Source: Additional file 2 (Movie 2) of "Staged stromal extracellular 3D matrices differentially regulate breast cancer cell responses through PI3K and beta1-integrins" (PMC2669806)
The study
The authors let mouse fibroblasts lay down three-dimensional extracellular matrices, remove the fibroblasts, and culture human breast epithelial cell lines in what remains. They compare growth, shape and movement between substrates. Control ("early") matrix comes from NIH-3T3 fibroblasts and has randomly organised fibres; tumor-associated ("late") matrix comes from fibroblasts of mouse squamous cell carcinomas and has parallel fibres.

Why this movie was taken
It is one of three movies, one per cell line, comparing behaviour across substrates. This one shows MCF-7, a tumorigenic breast line (an estrogen receptor modified version), with no inhibitor described. Transmitted-light imaging with a phase-contrast appearance, wide-field, no fluorescent marker. Montage: top left, control 3D matrix (3D Ctrl); top right, tumor-associated 3D matrix (3D TA); bottom left, 2D control (2D Ctrl); bottom right, only the cell name and scale bar. One image every 10 min for 6 h (37 frames). Scale bar 100 µm.

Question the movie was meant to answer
What shapes do MCF-7 cells take, and how, if at all, do they move and associate with each other, on 2D and within each 3D matrix?

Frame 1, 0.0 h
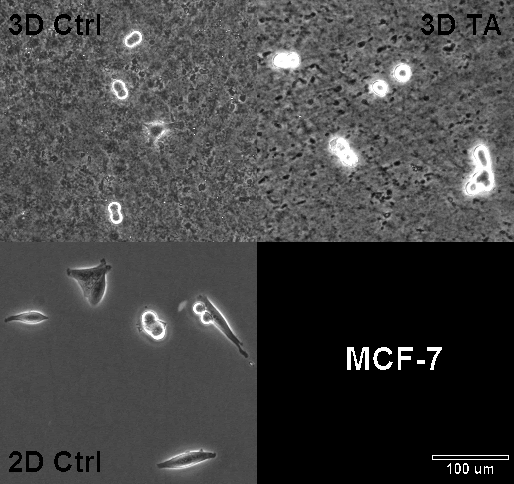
MCF-7 cells are luminal-type breast tumor cells, and their shape reflects a balance between integrin grip on the substrate, actomyosin tension pulling the cell round, and E-cadherin adhesion to neighbours. In other work, fibroblast-derived matrices contain networks of fibronectin and collagen I (PMC3141768), so they offer fibrous attachment sites, whereas a flat surface lets a cell spread in one plane. The experiment asks whether random control fibres or parallel tumor-associated fibres change how these cells spread, move and join.

At the start, the substrates already differ. On 2D most cells are well attached: flattened, phase-dark bodies drawn into a triangle or spindles with tapered ends, where adhesions probably anchor them. One 2D pair is rounded and bright, with short spikes at its edge that look like retraction fibres. Its two lobes are each about 20 µm wide, larger than the two small round bodies (about 15 µm) lying against a spindle cell, so the pair is probably two mitotic cells side by side, although one late division cannot be excluded. In control matrix, three compact two-lobed units, either daughter pairs or adhering cells, sit beside one spread, angular cell. In tumor-associated matrix, cells are mostly rounded and highly refractile, singly or in small groups, with one more elongated unit in a cluster and no obvious common alignment. Rounding suggests weak spreading, but recent plating or division could also explain it; movement cannot yet be judged.

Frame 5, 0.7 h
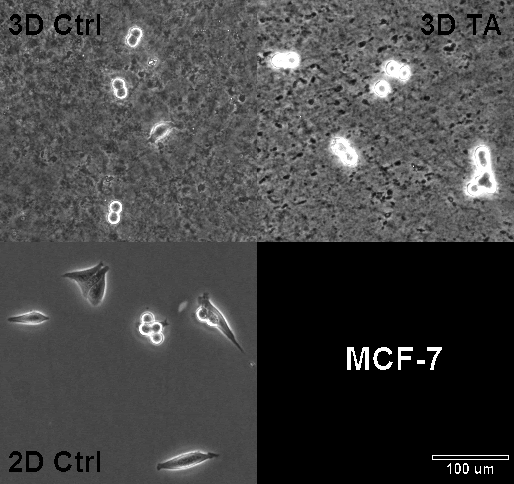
Cell division, rather than migration, dominates this interval. On 2D, each cell of the rounded pair divides, one by 0.3 h and the other by 0.5 h, leaving four small bodies in contact. Their close timing suggests they are sisters still in step. In tumor-associated matrix, the larger solitary round cell becomes two smaller touching cells between 0.5 and 0.7 h, so its rounding was mitotic, with cortical actomyosin tension and loosened adhesions, rather than simply failed spreading.

In control matrix, the lowest two-lobed unit resolves into two nearly separate spheres, consistent with a cytokinetic furrow tightening, while the angular cell pulls in to a thicker, brighter spindle, probably by contraction and loss of some adhesions. The top pair turns in place by about 30° and gains a cleft, and the lowest pair turns by about 20°, so weakly spread pairs can pivot without travelling. The small bodies against the 2D spindle flatten into its outline, perhaps daughters respreading. Cells on all three substrates otherwise stay nearly in place, and the other tumor-associated groups barely change.

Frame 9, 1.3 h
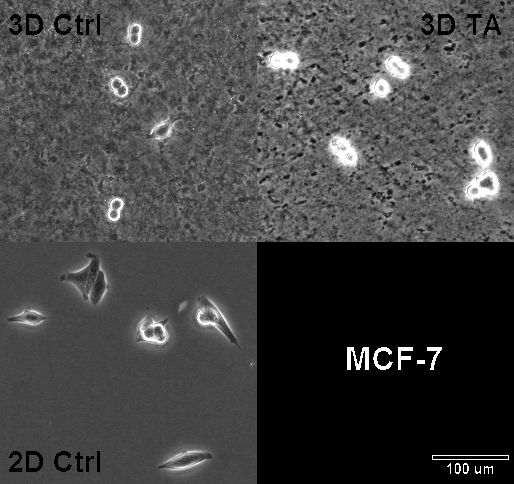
Freshly divided MCF-7 cells are leaving mitosis by holding together, and only on 2D do they clearly respread. There, the four daughters draw into one compact cluster whose edge puts out pointed protrusions by 1.3 h, as expected when cortical tension falls and integrin adhesions rebuild. In tumor-associated matrix, the new daughter pair also closes up, from two spheres into a smooth capsule, but stays refractile and barely spread. Strengthening cell-cell contact, probably through E-cadherin, would explain this flattening together.

Association is not uniform, however. The elongated cell in the tumor-associated cluster shortens to an oval as its bridge to the neighbours thins, leaving a narrow gap or very slight contact by 1.3 h; contraction seems likelier than migration. In control matrix, the middle pair pivots in place, and the angular cell keeps a thin, curved process.

The 2D "triangle" is really two cells: a boundary now separates a broad, protruding cell from a spindle neighbour. Cell bodies still travel little on any substrate.

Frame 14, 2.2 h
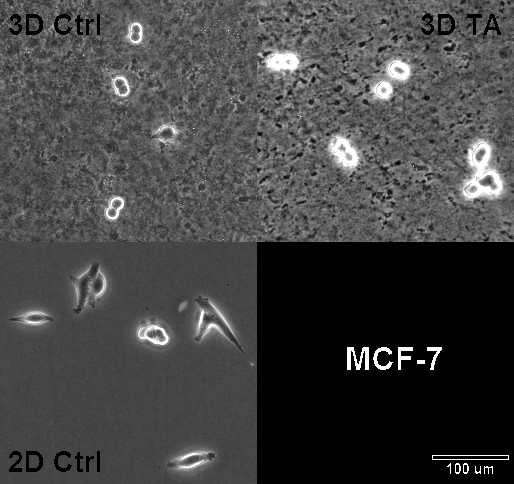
MCF-7 cells on 2D are remodelling their adhesions quickly while mostly staying where they are. The spindle unit farthest from the others lets go at one end: it keeps its length of roughly 75 µm to about 1.7 h, then pulls in one tip and is a brighter body of about 53 µm at 2.0 h, most of the change falling within one 10 min step. Abrupt release of an end adhesion under actomyosin tension is the likely cause. The rounded bodies beside the other 2D spindle flatten by 1.5 h, send out several short protrusions, then keep one arm, leaving a V-shaped outline with a smooth concave edge. Such an edge suggests tension strung between two anchored ends; whether the arm holds one cell or both is not resolvable here. In the neighbouring pair, the broad cell withdraws its side arm and narrows while its partner thickens, yet their contact holds.

The four-daughter cluster loses its points and becomes a smooth, compact mass, with only small new protrusions by 2.2 h, so the respreading I described at 1.3 h was temporary. Cell-cell cohesion probably outweighs substrate grip here.

In matrix, compaction without spreading continues: the middle control pair's cleft fills in, and the tumor-associated daughters merge into one oval outline. The angular control cell loses its curved process and rounds. The lowest control pair stays two distinct spheres, so compaction is not uniform.

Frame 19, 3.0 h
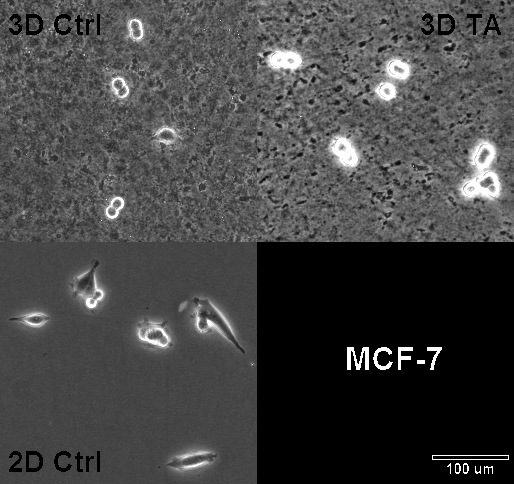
A cell on 2D completes mitotic rounding and division without losing its neighbour. The thickened partner in the upper pair becomes a bright sphere by 2.3 h, stays round through 2.7 h and is two small daughters by 2.8 h, so its thickening at 2.2 h was probably mitotic entry rather than adhesion remodelling. The broad cell draws in its lower arm but stays attached to the daughters, so cell-cell contact outlasts the loss of spreading. In other work, mitotic MCF-7 cells reinforce matrix adhesion poorly but adhere more strongly to neighbours, partly through β1 integrin (PMC10104879); that may be happening here, with E-cadherin probably contributing.

The four-daughter cluster protrudes again from 2.5 h, so its compaction was not final; cohesion and substrate grip seem to alternate. In the V-shaped unit, two dark bodies appear along the short arm at 2.7 h, then the arm collapses into a lobed mass against the spindle by 3.0 h. The arm may therefore hold both of the small round cells that began beside the spindle, with its end probably detaching.

In control matrix, the middle pair's cleft reappears, so that compaction was reversible, and the top pair tilts a little further. Cells in both matrices otherwise stay rounded, shifting only slightly.

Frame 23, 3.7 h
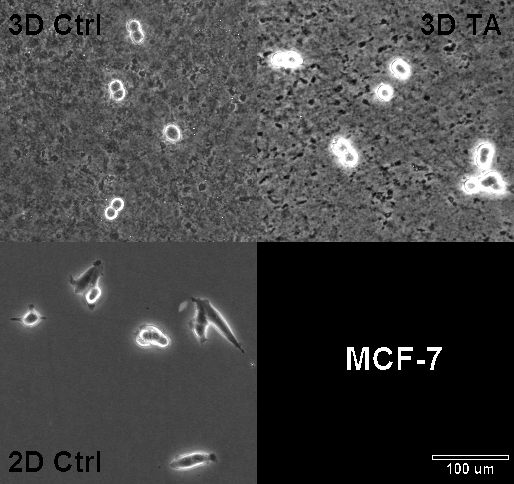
MCF-7 cells on 2D rebuild adhesions within tens of minutes of losing them, while cells in matrix mostly stay round. In the V-shaped unit, the collapsed lobe re-extends from 3.2 h and by 3.7 h is a flattened arm joined to the spindle at one end. It had therefore withdrawn only temporarily. Two dark bodies show along it, so with the spindle this unit probably contains three cells. The farthest spindle unit also lengthens again by 3.3 h, and a pale bar appears between two dark bodies from 3.2 h, so it too is probably a pair. The newest daughters repeat the post-mitotic pattern, closing from two spheres into a capsule by 3.3 h, with a small foot at the free end by 3.7 h; their broad neighbour fans out a scalloped edge, then narrows again.

The isolated 2D spindle shortens and brightens over thin residual processes, probably through actomyosin contraction; mitotic entry is possible but unproven. The four-daughter cluster retracts its protrusions again.

In control matrix, the formerly angular cell loses its fringe and becomes a smooth oval. It now lies about 20 µm from its starting point, roughly one cell diameter, so it has shifted while losing spread. The top pair's cleft deepens and the middle pair pivots. In tumor-associated matrix, one clustered cell extends a short point, the clearest sign of spreading there.

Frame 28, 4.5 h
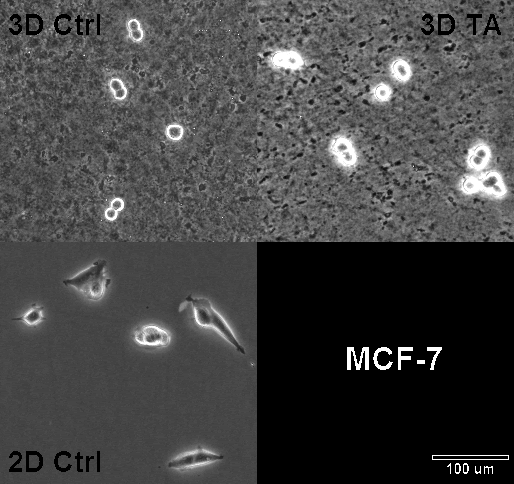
MCF-7 cells on 2D are joining into shared, flattened units. In the upper group, the newest daughters lose their bright rounded edge from 4.2 h and by 4.5 h lie within one triangular outline with the broad cell. Falling cortical tension, rebuilt integrin adhesions and cell-cell contact probably act together here. The foot at their free end persists to 4.3 h, then gives way to a rounded, ruffled margin. In the V-shaped unit, one body in the short arm bulges out as a round lobe at 3.8 h while a thin process beside it still reaches the foot; the arm then collapses by 4.0 h and flattens along the spindle, so the boundaries are no longer clear.

The compact isolated 2D cell puts out new short protrusions without dividing, favouring contraction over mitotic entry. The four-daughter cluster protrudes briefly at 3.8 h, then rounds into an oval.

In tumor-associated matrix, the oval unit beside the cluster becomes clearly two-lobed by 4.5 h. It shows no spherical stage first, so a hidden boundary emerging between two cells is likelier than division. In control matrix, the formerly angular cell becomes nearly spherical; mitotic rounding is possible, but so is weak adhesion.

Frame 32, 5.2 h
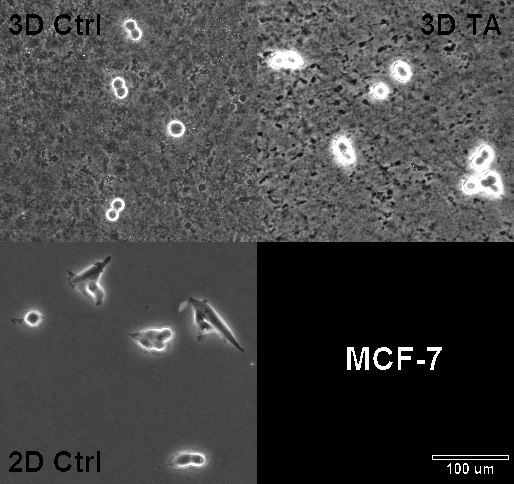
Contraction and re-spreading keep alternating in MCF-7 cells on 2D. The spindle unit farthest from the others, which had re-extended to nearly 70 µm, contracts again: it is still long at 4.8 h, then pulls in both tips and by 5.2 h is a bright, two-lobed body of about 47 µm. With no spherical mitotic stage seen, this is probably two adherent cells contracting together as their end adhesions release, repeating the shortening at 2.0 h. The isolated cell rounds into a sphere with one residual process, which reopens mitotic entry as a possibility.

Other 2D cells regain grip. The short-arm part of the V-shaped unit sends out ruffled protrusions from 4.7 h and separates visibly from the spindle, so they had not merged. The upper group's triangle resolves into a tapered broad cell with the daughter unit still attached, and the four-daughter cluster becomes lobed, then extends a point.

In control matrix, the formerly angular cell stays spherical and undivided, while the middle and top pairs each pivot by about 10°. In tumor-associated matrix, one pair's cleft fills in as the pair shortens slightly, and the clustered cells draw closer and lose their point, consistent with cohesion without spreading.

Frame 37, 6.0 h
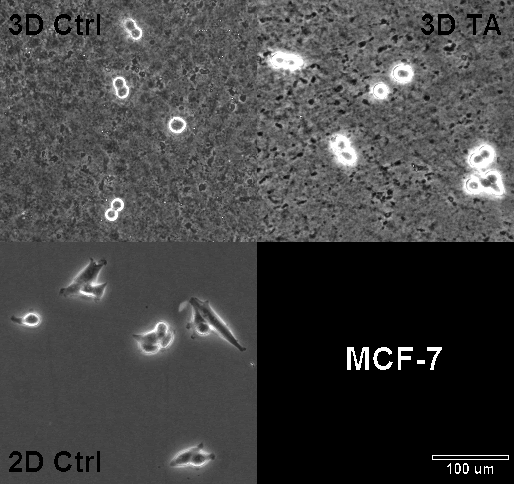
MCF-7 cells on 2D recover their grip within about 10 to 20 min of contracting, but do not turn it into sustained travel. The isolated sphere stretches into a short spindle by 5.5 h, then partly rounds again without dividing, so its rounding was probably contractile rather than the mitotic entry I reopened at 5.2 h. The farthest two-lobed unit regrows a pointed end by 5.3 h and flattens. The short arm of the V-shaped unit holds its foot until 5.8 h, with two bodies visible along it, then collapses against the spindle by 6.0 h; this repeated collapse suggests a weakly anchored end yielding to actomyosin tension. In the upper group, the broad cell swaps protrusions and the daughter unit grows a point while both stay joined.

In matrix, cohesion with little spreading persists. The spherical control cell shifts by another 9 µm or so, ending nearly 30 µm from where it began, and remains undivided after about 1.5 h, making weak adhesion likelier than normal mitosis. One tumor-associated pair's cleft reopens, showing reversible compaction, and the tumor-associated daughters swing their long axis by about 45° after 5.7 h. Another tumor-associated pair lies along the faint grain of the matrix and is about a quarter longer than at the start, but the other groups lie across it or keep turning, so there is no general alignment with the fibres over 6 h.

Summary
MCF-7 shape reflects integrin grip on the substrate, actomyosin tension and cell-cell adhesion, probably through E-cadherin. The movie shows only the resulting shapes. On 2D, grip wins often but briefly: cells flatten, protrude, contract and re-spread within tens of minutes while staying nearly in place. One spindle unit shortens abruptly at 2.0 h and again at 5.2 h, re-extending each time. Two adjacent rounded cells divide by 0.3 and 0.5 h. Their four daughters remain one cluster that alternates between points and compaction (pointed at 1.3 h, smooth at 4.5 h, lobed and pointed at 6.0 h). An upper cell rounds and divides by 2.8 h beside its neighbour, and its daughters flatten against that neighbour by 4.5 h.

In both matrices, cohesion with little spreading dominates. The one spread control cell shortens by 1.3 h and is spherical from about 4.5 h, shifting nearly 30 µm over the 6 h. In tumor-associated matrix, one cell divides between 0.5 and 0.7 h, and its daughters stay a rounded unit. The elongated clustered unit shortens by 1.3 h and appears two-lobed by 4.5 h without a spherical stage, so it was probably two cells.

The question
The movie answers partly. Shape is clear: 2D cells are mostly flattened spindles or angular groups, whereas cells in both matrices are mostly round, single, paired or in small groups (0.0, 3.0 and 6.0 h). Movement is mainly shape change, pivoting and small shifts: apart from the one control cell, at about 5 µm per hour, the tracked units end within about 20 µm of their start. By contrast, in the study's MCF-10A movie one control-matrix cell travels over 100 µm and joins a group. Here groups mostly persist, daughters stay together, and no separated cells clearly come together into a new group. The tumor-associated matrix has only a faint grain; one pair lies and lengthens along it, but the other groups do not, unlike the elongated, parallel cells in the MDA-MB-231 movie. One small field per substrate over 6 h cannot establish rates or a difference between the matrices, and unlabelled images cannot identify the adhesions.

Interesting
First, daughters on 2D re-spread within about 1.7 h of the 2.8 h division, whereas the tumor-associated daughters stay rounded for over 5 h. Matrix may limit post-mitotic adhesion. Confidence is low: one division in matrix, and the 2D four-daughter cluster also spread slowly. Time re-spreading in many divisions with a paxillin reporter, with and without integrin activation.

Second, the spread control-matrix cell rounds, stays undivided for about 1.5 h as a sphere, and shifts about one cell diameter while the matrix around it stays still. The rounding and shift are certain; weak adhesion, mitotic delay or early death could explain the rounding, and the shift could be crawling, pulling on fibres or passive drift of a loosened cell. A histone reporter, a viability dye and longer imaging would separate these.

Third, control-matrix pairs pivot, and clefts in both matrices fill and reopen. The top pair turns by about 90° over 6 h, mostly in one direction, whereas the middle pair only rocks back and forth. Collective rotation is known in freely expanding T84 epithelial colonies (PMC9943890), but whether the turning here is active is uncertain. It could reflect tension across a shared junction, or passive turning that hides or reveals the cleft. Three-dimensional imaging with labelled nuclei and E-cadherin, plus myosin inhibition, would test this.

